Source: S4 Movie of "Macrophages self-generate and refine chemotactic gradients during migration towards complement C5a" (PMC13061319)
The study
The authors place mouse bone marrow-derived macrophages (BMDMs) in Insall chemotaxis chambers, in which two wells are joined by a narrow bridge, and film their behaviour with the attractant C5a supplied in different ways: none, the same concentration everywhere, or a gradient set up in advance.

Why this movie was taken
It is the positive control with an imposed gradient, for comparison with chambers that start with uniform C5a. BMDMs from wild-type mice were loaded in the top well without C5a; the bottom well held 10 nM C5a, so a 0–10 nM gradient is set up across the bridge between them. The methods say cells were given LPS (10 ng/ml) a day before chemotaxis experiments. Single panel, phase contrast, 10× objective, no fluorescent marker, so C5a itself is not visible. 37 °C, 5% CO2. One frame per 10 min; the printed clock runs from 00:00 to 18:00 h. Scale bar 200 µm. The label reads "0-10nM C5a".

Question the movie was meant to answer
How do the macrophages move, orient and distribute themselves on the bridge over time in an imposed C5a gradient?

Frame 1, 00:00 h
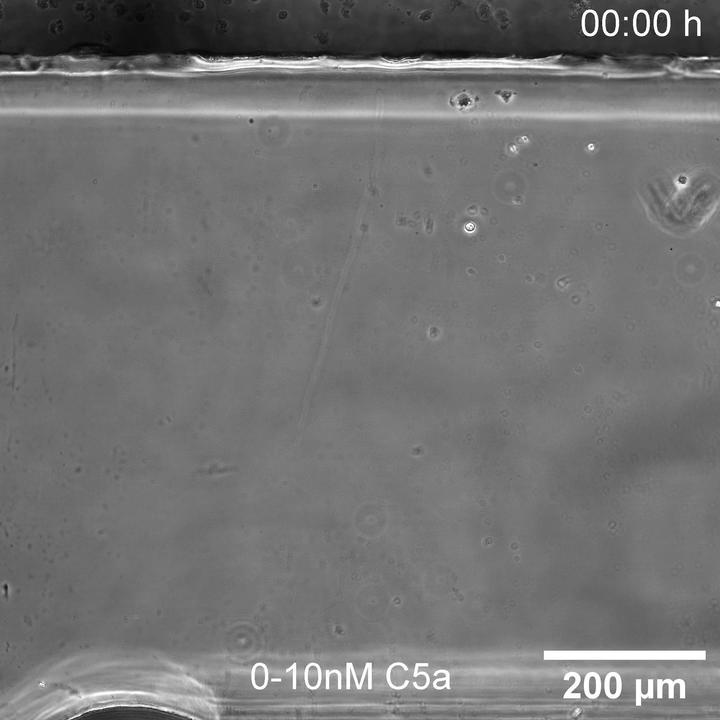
The bone marrow-derived macrophages begin as a reservoir in the C5a-free well, with a nearly empty bridge between them and the 10 nM C5a source. Many dark, granular cells lie in the upper well. Only two irregular, probably spread macrophages sit at the bridge's entrance, and the few small round bodies beyond them could be unspread cells or debris.

From other work, macrophages sense C5a mainly through C5aR1, a Gi-coupled receptor. Slightly higher receptor occupancy on the up-gradient side biases PI3K and Rac signalling, and Arp2/3-driven actin then extends a lamellipodium there while myosin retracts the rear. LPS given the day before should have left these cells inflammatory and adhesive, which may alter their shape and speed.

C5a is invisible here. For a protein of about 10 kDa, diffusion across roughly 0.7 mm should take from half an hour to a few hours, so the gradient may still be forming. The cells may also deplete C5a by binding and internalising it, making the local gradient differ from the imposed one.

The experiment tests whether macrophages enter the bridge, point toward the C5a well and keep going. A single frame shows no movement, so this sparse distribution is the baseline, with no sign yet of a directed response.

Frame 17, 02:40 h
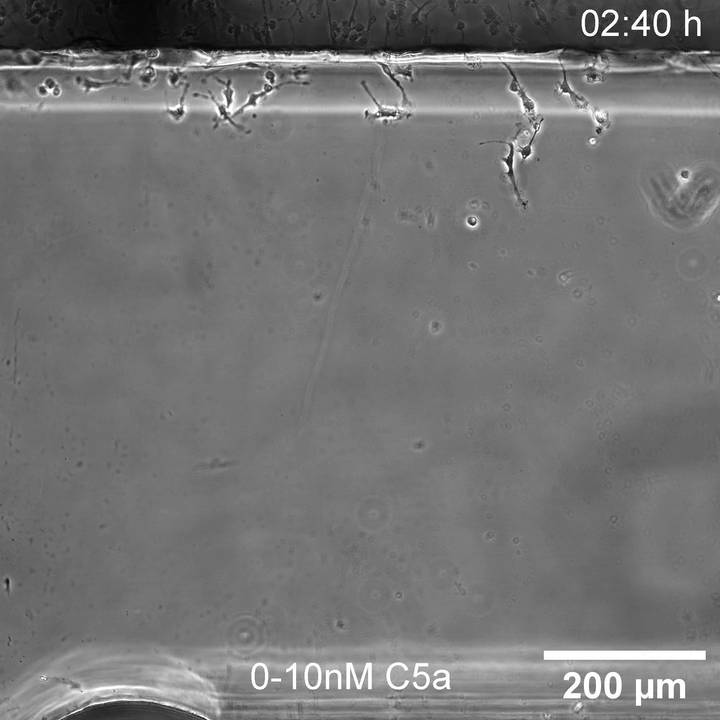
The macrophages have begun invading the bridge from the C5a-free well, after roughly an hour in which none arrived. The first newcomers reach the entrance between about 01:00 and 01:10, and by 02:40 they line much of its width. The delay fits a gradient still building by diffusion; these chambers are usually left about an hour for the gradient to form [PMC3001854]. It also fits cells needing time to attach and polarise: those in the well are round at first and visibly elongate from about 01:00, just as entry starts.

The lead macrophage starts compact with a thin spread margin, then elongates and moves about 100 µm, partly sideways, roughly 0.6 µm/min. It now extends a process toward the C5a source while an older side process persists. Probably Rac/Arp2/3-driven actin is winning at one front while rear detachment lags, consistent with strong adhesion. Some followers touch end to end, perhaps guided by contact or a shared route.

Directed entry is therefore plausible but unproven: crowding could also push cells outward, and several still lie obliquely or crosswise. One of the two bodies I called spread macrophages stayed put for over two hours, so it may be nonmotile or debris.

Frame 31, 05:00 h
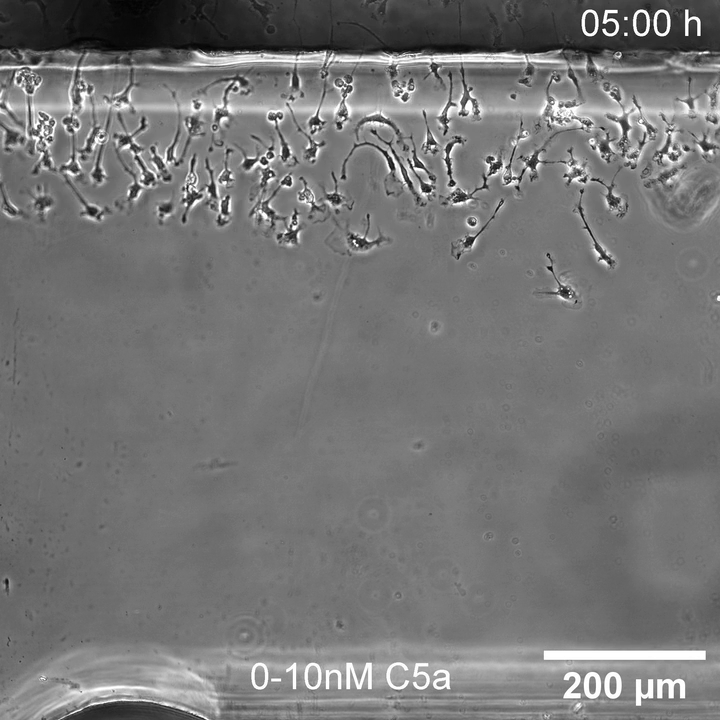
The macrophages now advance toward the C5a source as a broad, coherent front rather than scattered scouts. Since 02:40 they have kept pouring from the C5a-free well across the full width, and the bulk front has gained roughly 130 µm. It moves slowly at first, then faster after about 03:50, at over 1 µm/min.

Most cells now share a polarity: a body with a broad or ruffled leading margin faces the source, and a long thin tail trails toward the well. This suggests that one Rac/Arp2/3-driven front has won in most cells, while adhesion still delays rear release. The sideways and branched shapes common earlier are now a minority.

This strengthens the case for chemotaxis. Even isolated leaders with free space around them point roughly up-gradient, so pushing alone is unlikely. Repulsion between crowded cells could still add outward bias. A dense front might also deplete C5a locally and steepen the gradient it reads, but that is a guess here.

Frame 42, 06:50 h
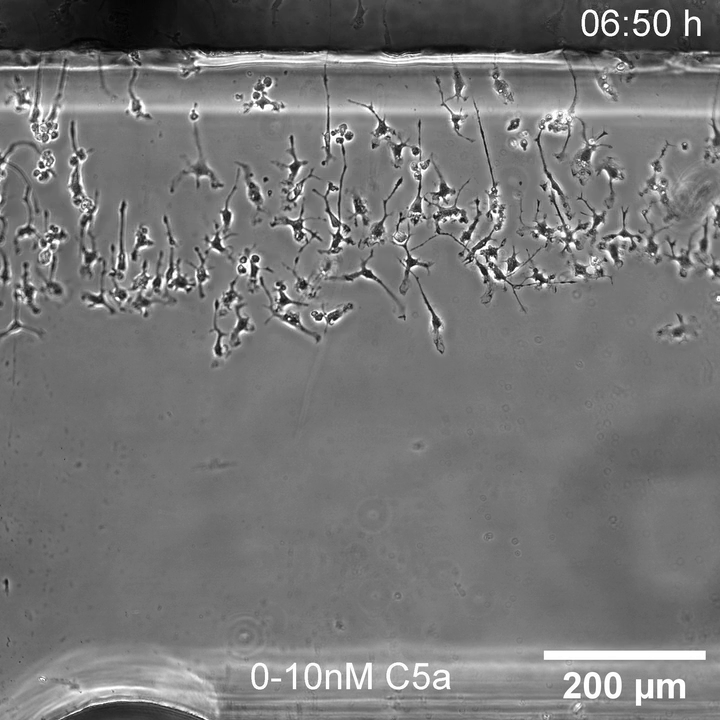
The macrophages now travel as a band that is thinning at the back: the bulk front gains about 110 µm, close to 1 µm/min, while the zone near the entrance empties out. Pressure from the crowded well alone should keep density highest there, so this further supports directed migration.

The early scouts on one flank stop advancing and turn partly crosswise, and the bulk largely catches up with them. New leaders emerge from the middle of the front. Being ahead therefore gives no lasting advantage; perhaps the scouts briefly lose a clear C5a difference across their bodies, or the band sharpens its own gradient by removing C5a. Neither can be seen here.

Many leading cells still trail tails toward the well, but branched shapes are again common, especially where cells touch. Behind the front, one macrophage stays splayed from about 06:00, its tail seemingly anchored. Strong rear adhesion or a weaker cue left behind the band could each hold it.

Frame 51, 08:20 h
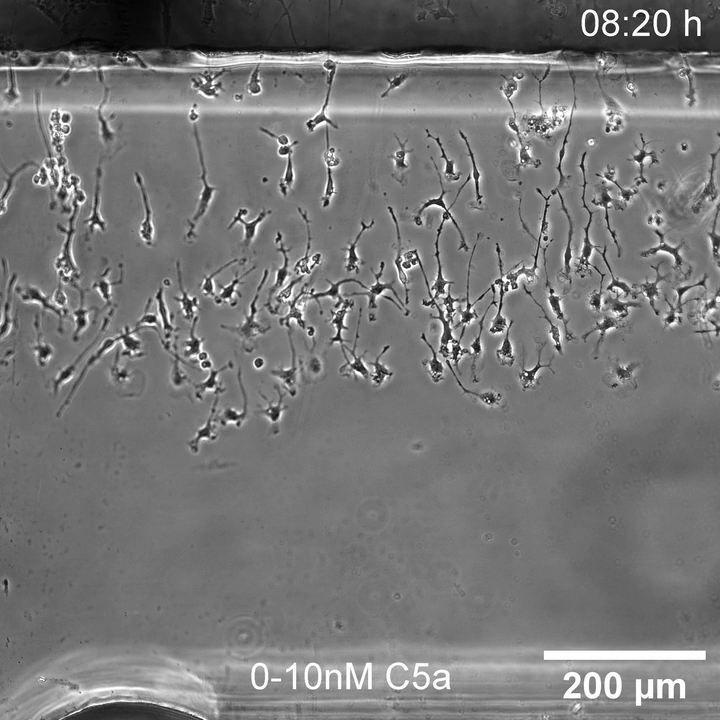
The macrophages keep climbing toward the C5a source, but the band is loosening. The bulk front gains roughly 90–100 µm, about 1 µm/min as before, and the lead cells pass the bridge's midpoint. Followers string out behind with thin tails and wider gaps, so cells probably differ in how fast they free their rears.

Individual advance is stop-start. A leading group on one side surges about 60 µm by 07:20, then slows until about 08:00 before moving again. The lone central leader stalls from about 07:40 and turns sideways, its long tail still reaching back into the crowd, while the bulk closes in. Another front cell flattens almost radially around 07:50, then by 08:20 appears polarised again, as if its Rac-driven protrusion briefly lost a single winner.

The splayed straggler has elongated toward the source and crept forward, its tail still stretched toward the entrance. This favours rear adhesion over a missing cue: cells behind the band still orient, so if the band consumes C5a, it probably leaves a readable gradient.

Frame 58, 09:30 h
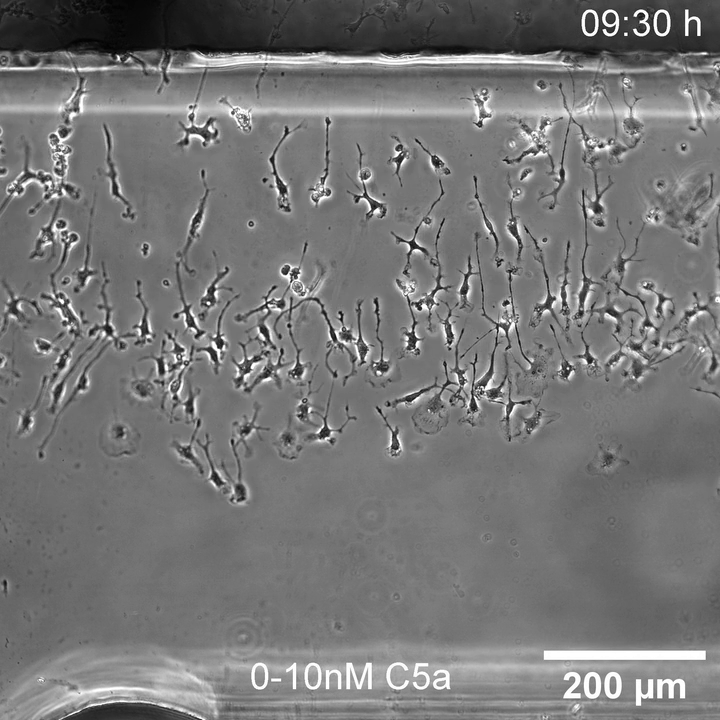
The macrophages still climb toward the C5a source, but unevenly. The bulk front keeps nearly its earlier pace overall, about 0.9 µm/min, yet the farthest leaders gain about 50 µm by 09:00 and only about 15 µm afterwards. In the crowded half, the front first creeps at roughly 0.5 µm/min, then quickens to about 1 µm/min after 09:10.

Several front cells flatten into broad, thin discs with little tail. Probably Rac/Arp2/3-driven protrusion spreads around their edges instead of one front winning. Nearer the source, more C5a receptors may be occupied, so the difference across a cell becomes harder to read; brief repolarisation or desensitisation would look similar.

Flattening is not arrest, though. One isolated macrophage stays fairly flat and short-tailed, briefly elongates near 09:00, and gains about 110 µm (1.6 µm/min), outrunning its crowded neighbours. It needs no contact or pushing to find the direction, so it probably reads C5a itself.

Behind the band, cells still orient toward the source. One straggler's tail shortens as its body creeps forward, showing that rear adhesion does release, only late.

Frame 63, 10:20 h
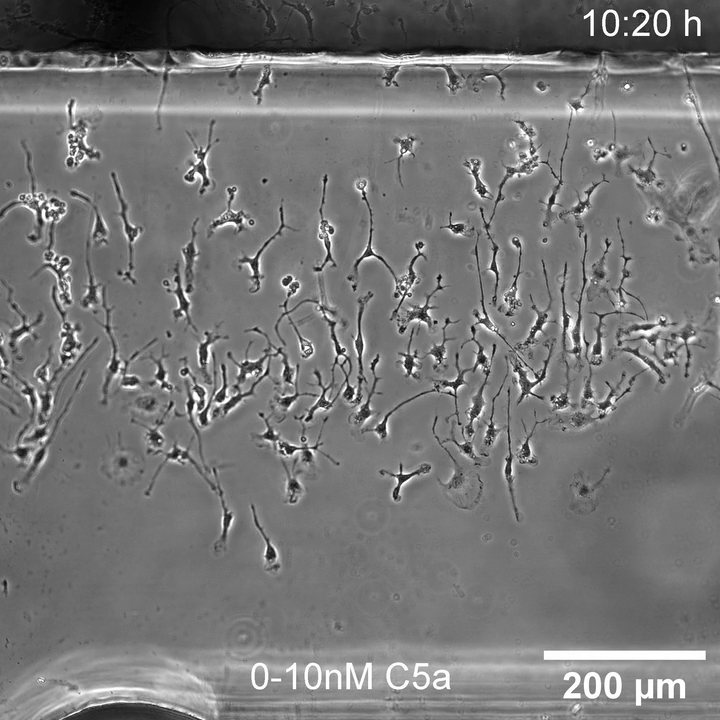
The farthest macrophages regain pace: the leading one gains roughly 80–90 µm, about 1.5 µm/min until 10:00, then nearly 2 µm/min as it elongates with a trailing tail. It is now more than three-quarters of the way across the bridge, while the bulk front gains only about 40–50 µm. Renewed speed closer to the source means the leaders' slowdown I noted earlier was probably not simple receptor saturation.

Nor does flattening necessarily mean a lost front. One disc-like cell advances about 90 µm and now shows a broad fan facing the source with a long tail, probably a wide Rac/Arp2/3-driven lamellipodium with rear adhesion. Another disc gains only about 30 µm, and the lone macrophage that outran its neighbours slows, veering sideways and growing a tail. A central leader stalls after 10:00 and branches, so pausing seems cell-specific.

New macrophages emerge at the entrance after 10:00, so recruitment continues behind the band. Entry alone does not prove that a cue still reaches the well: in the study's chamber without C5a, macrophages also spread onto the bridge, later and with little net direction.

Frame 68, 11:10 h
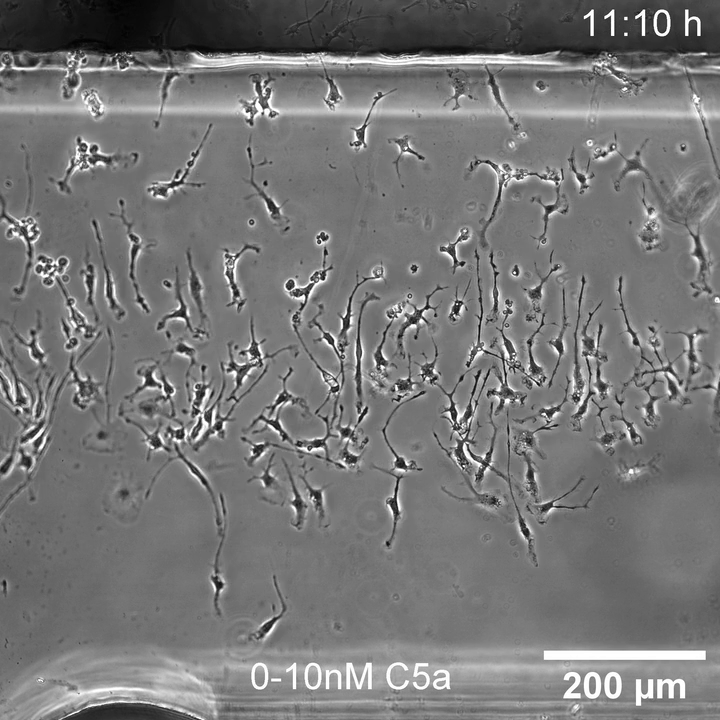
The macrophage population keeps climbing, but it stretches out further. The farthest leader holds nearly 2 µm/min and is now close to the edge of the C5a well, and a second gains about 75 µm on a long tail, while the crowded bulk advances only roughly 20–40 µm. Sustained speed near the source argues again that C5a there has not saturated direction sensing. The leader's oblique turn at 11:10 is too brief to interpret.

The central branched macrophage resolves its indecision: by 10:40 one process points to the source with two arms behind, then it slims and pushes forward. Probably Rac/Arp2/3-driven protrusion consolidates there as the rear arms retract. By contrast, the flat cell that had been veering sideways gains little ground and drags long side processes.

Recruits keep entering. One, if tracked correctly, covers over 100 µm in about 30 minutes from 10:40, faster than the leaders. Open space may help, and its direction suggests that a readable cue persists behind the band.

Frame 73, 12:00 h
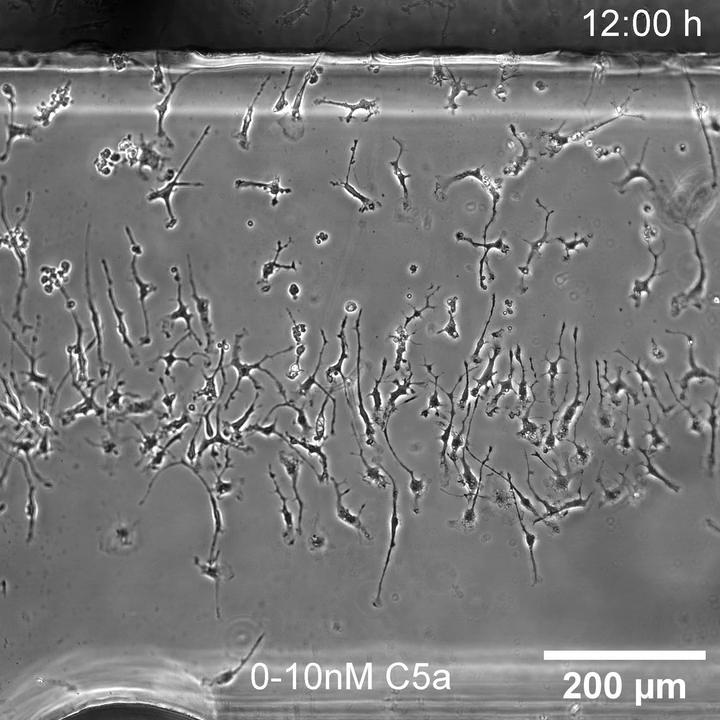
The macrophages still move toward C5a, but the lead now belongs to one cell while the pack behind it advances at much the same depth. The farthest macrophage travels about 80 µm, partly sideways, and reaches the C5a well's edge; its oblique turn has persisted, perhaps because the gradient bends or weakens there.

The second leader stalls: its body slips back about 20 µm by 11:40 while a thin process still points to the source, then spreads sideways. A central leader extends its tip about 70 µm, mostly before 11:30, but its body hardly follows. Rac/Arp2/3-driven protrusion and rear retraction are thus uncoupled, probably by adhesion. These stalls weaken my inference that direction sensing stays unsaturated near the source.

The band's front gains only about 25–45 µm. Its rear keeps up locally, advancing about 60 µm in places, but overall followers match the front rather than close on it. Behind it, one branched recruit still gains about 75 µm up-gradient, so branching need not stop net chemotaxis and a usable cue probably remains there.

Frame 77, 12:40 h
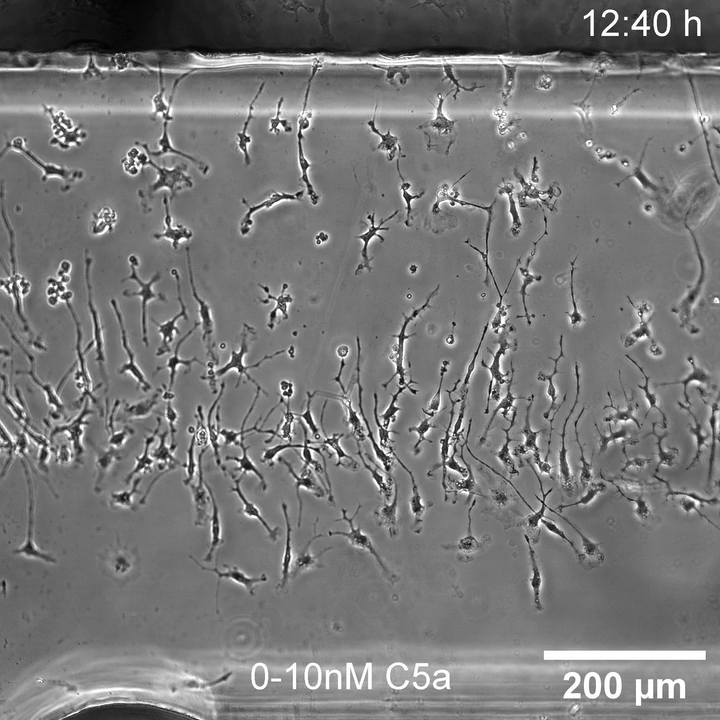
The macrophages keep climbing, but the band grows deeper rather than tighter: its front gains about 15–40 µm while leaders diverge. The central leader withdraws its long leading process by roughly 90 µm toward its body, mostly after 12:10. Probably the Rac/Arp2/3-driven front lost its support before adhesions let the body follow. The second leader stays crosswise and shifts mainly sideways. The flat, nearly tailless macrophage still gains about 40 µm (1 µm/min), as does an elongated leader elsewhere in the front, so a flat shape again does not mean lost direction. The farthest cell slips further into the C5a well's edge.

At the rear, the branched recruit advances about 85 µm (2 µm/min) and reaches the back of the pack, its former side arm becoming a trailing tail. An arched neighbour extends a process toward the source, but its body barely moves. Tail release is progressing elsewhere: a round body attached to one tail tip is carried forward about 50 µm, and another tail becomes beaded and parts from a remnant, perhaps tearing at adhesions. Continued climbing there supports a readable cue behind the band, though C5a itself is unseen.

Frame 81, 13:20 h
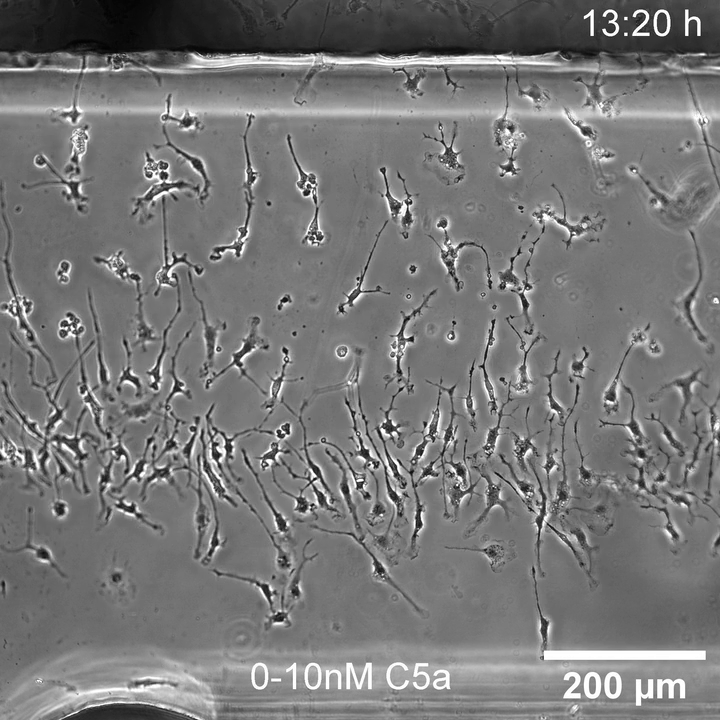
The macrophages' advance resumes at the front as stalled cells repolarise, while the bulk front gains only about 15–30 µm. The central leader re-extends toward the source and its body now follows by about 40 µm. A slender cell overtakes the still-crosswise second leader by gaining roughly 75 µm (almost 2 µm/min), and another on a long tail near the source gains about 55 µm. Retraction therefore did not mean lost responsiveness. The cell at the well's edge now moves mainly along it, perhaps because the gradient flattens there.

Behind the band, the arched recruit opens a new front facing the source and its body advances about 75 µm, leaving its earlier process aside: probably Rac/Arp2/3 activity shifted to a better-placed lamellipodium. Nearby, a strand spanning about 200 µm parts after 13:10 and the lower cell's tail shortens, consistent with adhesion failure under myosin tension. Another recruit's front splits into two arms by 13:00, slowing it; the source-facing arm appears to be winning. New entrants keep coming.

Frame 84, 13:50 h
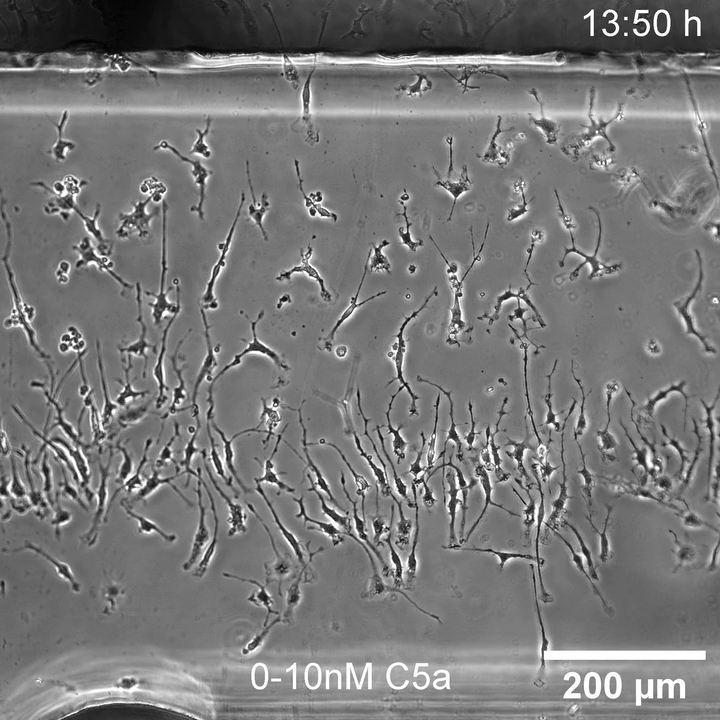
The macrophage front keeps climbing, most evenly in its crowded part, where the leading edge gains about 30–40 µm, while isolated leaders again diverge. The flat cell trades its fan for a thin crosswise shape and gains almost nothing, its arm reaching a neighbour's tail, so contact may be distracting it. The foremost cell of the crosswise cluster elongates obliquely toward the source and gains about 40 µm, and the cell farthest across on a long tail still advances at about 1 µm/min.

Behind the band, a recruit shows polarity being chosen: a broad, thin lamella opens toward the source by 13:30, and its body follows about 70 µm by 13:50. Its former side arm is left behind as a branched tail, probably as Rac/Arp2/3 activity concentrates at one front. Another follower advances about 90 µm, spinning out a long tail that still reaches a splayed neighbour. Speeds of 2–3 µm/min beat the front's, strengthening the case for a readable cue there, though open space could also help.

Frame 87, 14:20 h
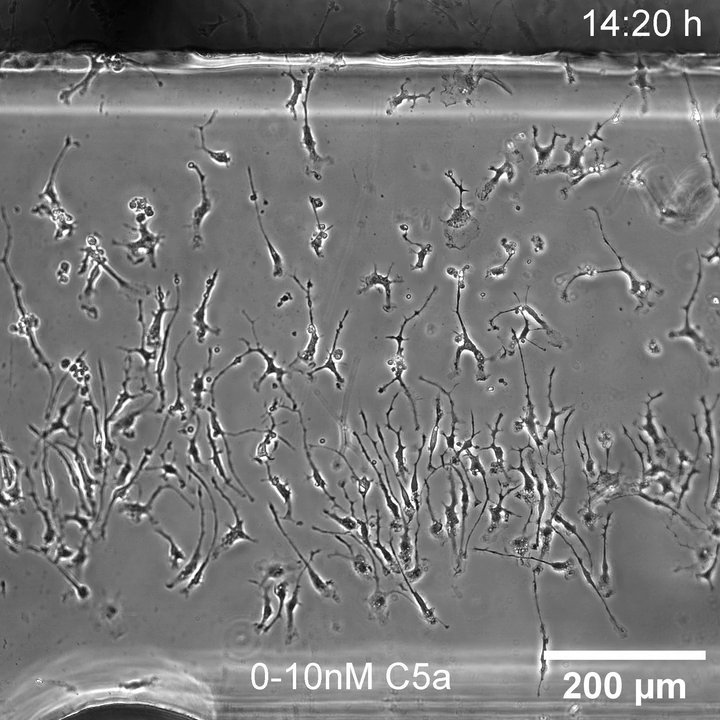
The macrophages keep climbing, with the crowded front gaining roughly 25–45 µm, and this interval best shows how their rears let go. Two followers with long tails pull them in by about 70 and 100 µm, each within ten minutes, while their bodies hardly advance. Such sudden release fits myosin tension breaking the last tail adhesions, and it shows that detachment need not produce an immediate forward step.

In the central front, the opposite end leads: a thin process extended earlier toward the source is now filled by a body that moves up about 50 µm. Behind the band, a branched recruit slims to one front and gains about 70 µm, and an arched one opens a source-facing process, again suggesting that Rac/Arp2/3 activity consolidates up-gradient.

The formerly flat cell slides about 70 µm sideways to its neighbour's tail, strengthening the idea that contact diverts it. The oblique leader in the crosswise cluster retracts, but its group now points more directly toward the source.

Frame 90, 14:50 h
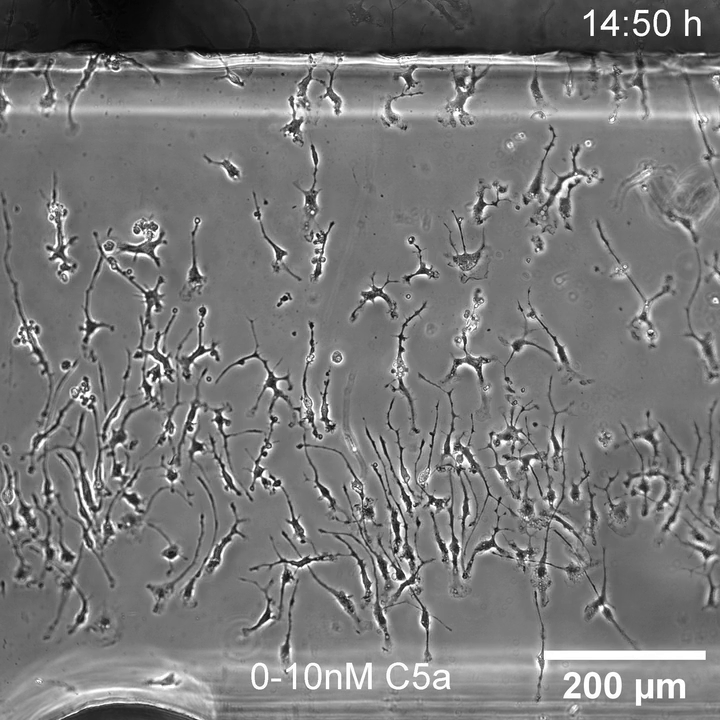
The macrophages are being recruited onto the bridge in a fresh wave while the bulk front gains only about 20–40 µm. Several new cells appear across the entrance by 14:50, many with processes toward the source. A readable cue may still reach the well, although spontaneous spreading could also contribute.

Followers behind the band again outpace the front. Two side by side gain roughly 60 and 90 µm; the slower parts from a round body at its rear, which stays behind, so trailing contacts can fail as well as drag. A branched cell loses its side arm by 14:40, straightens and gains about 50 µm. A forked neighbour extends its source-facing arm while the other points sideways, probably as Rac/Arp2/3 activity concentrates up-gradient.

Near the source, the leading group diverges: one member elongates and gains about 40 µm, while another stretches crosswise near neighbours' tails. The group's earlier reorientation was therefore not uniform. The farthest long-tailed cell slows, gaining only about 20 µm.

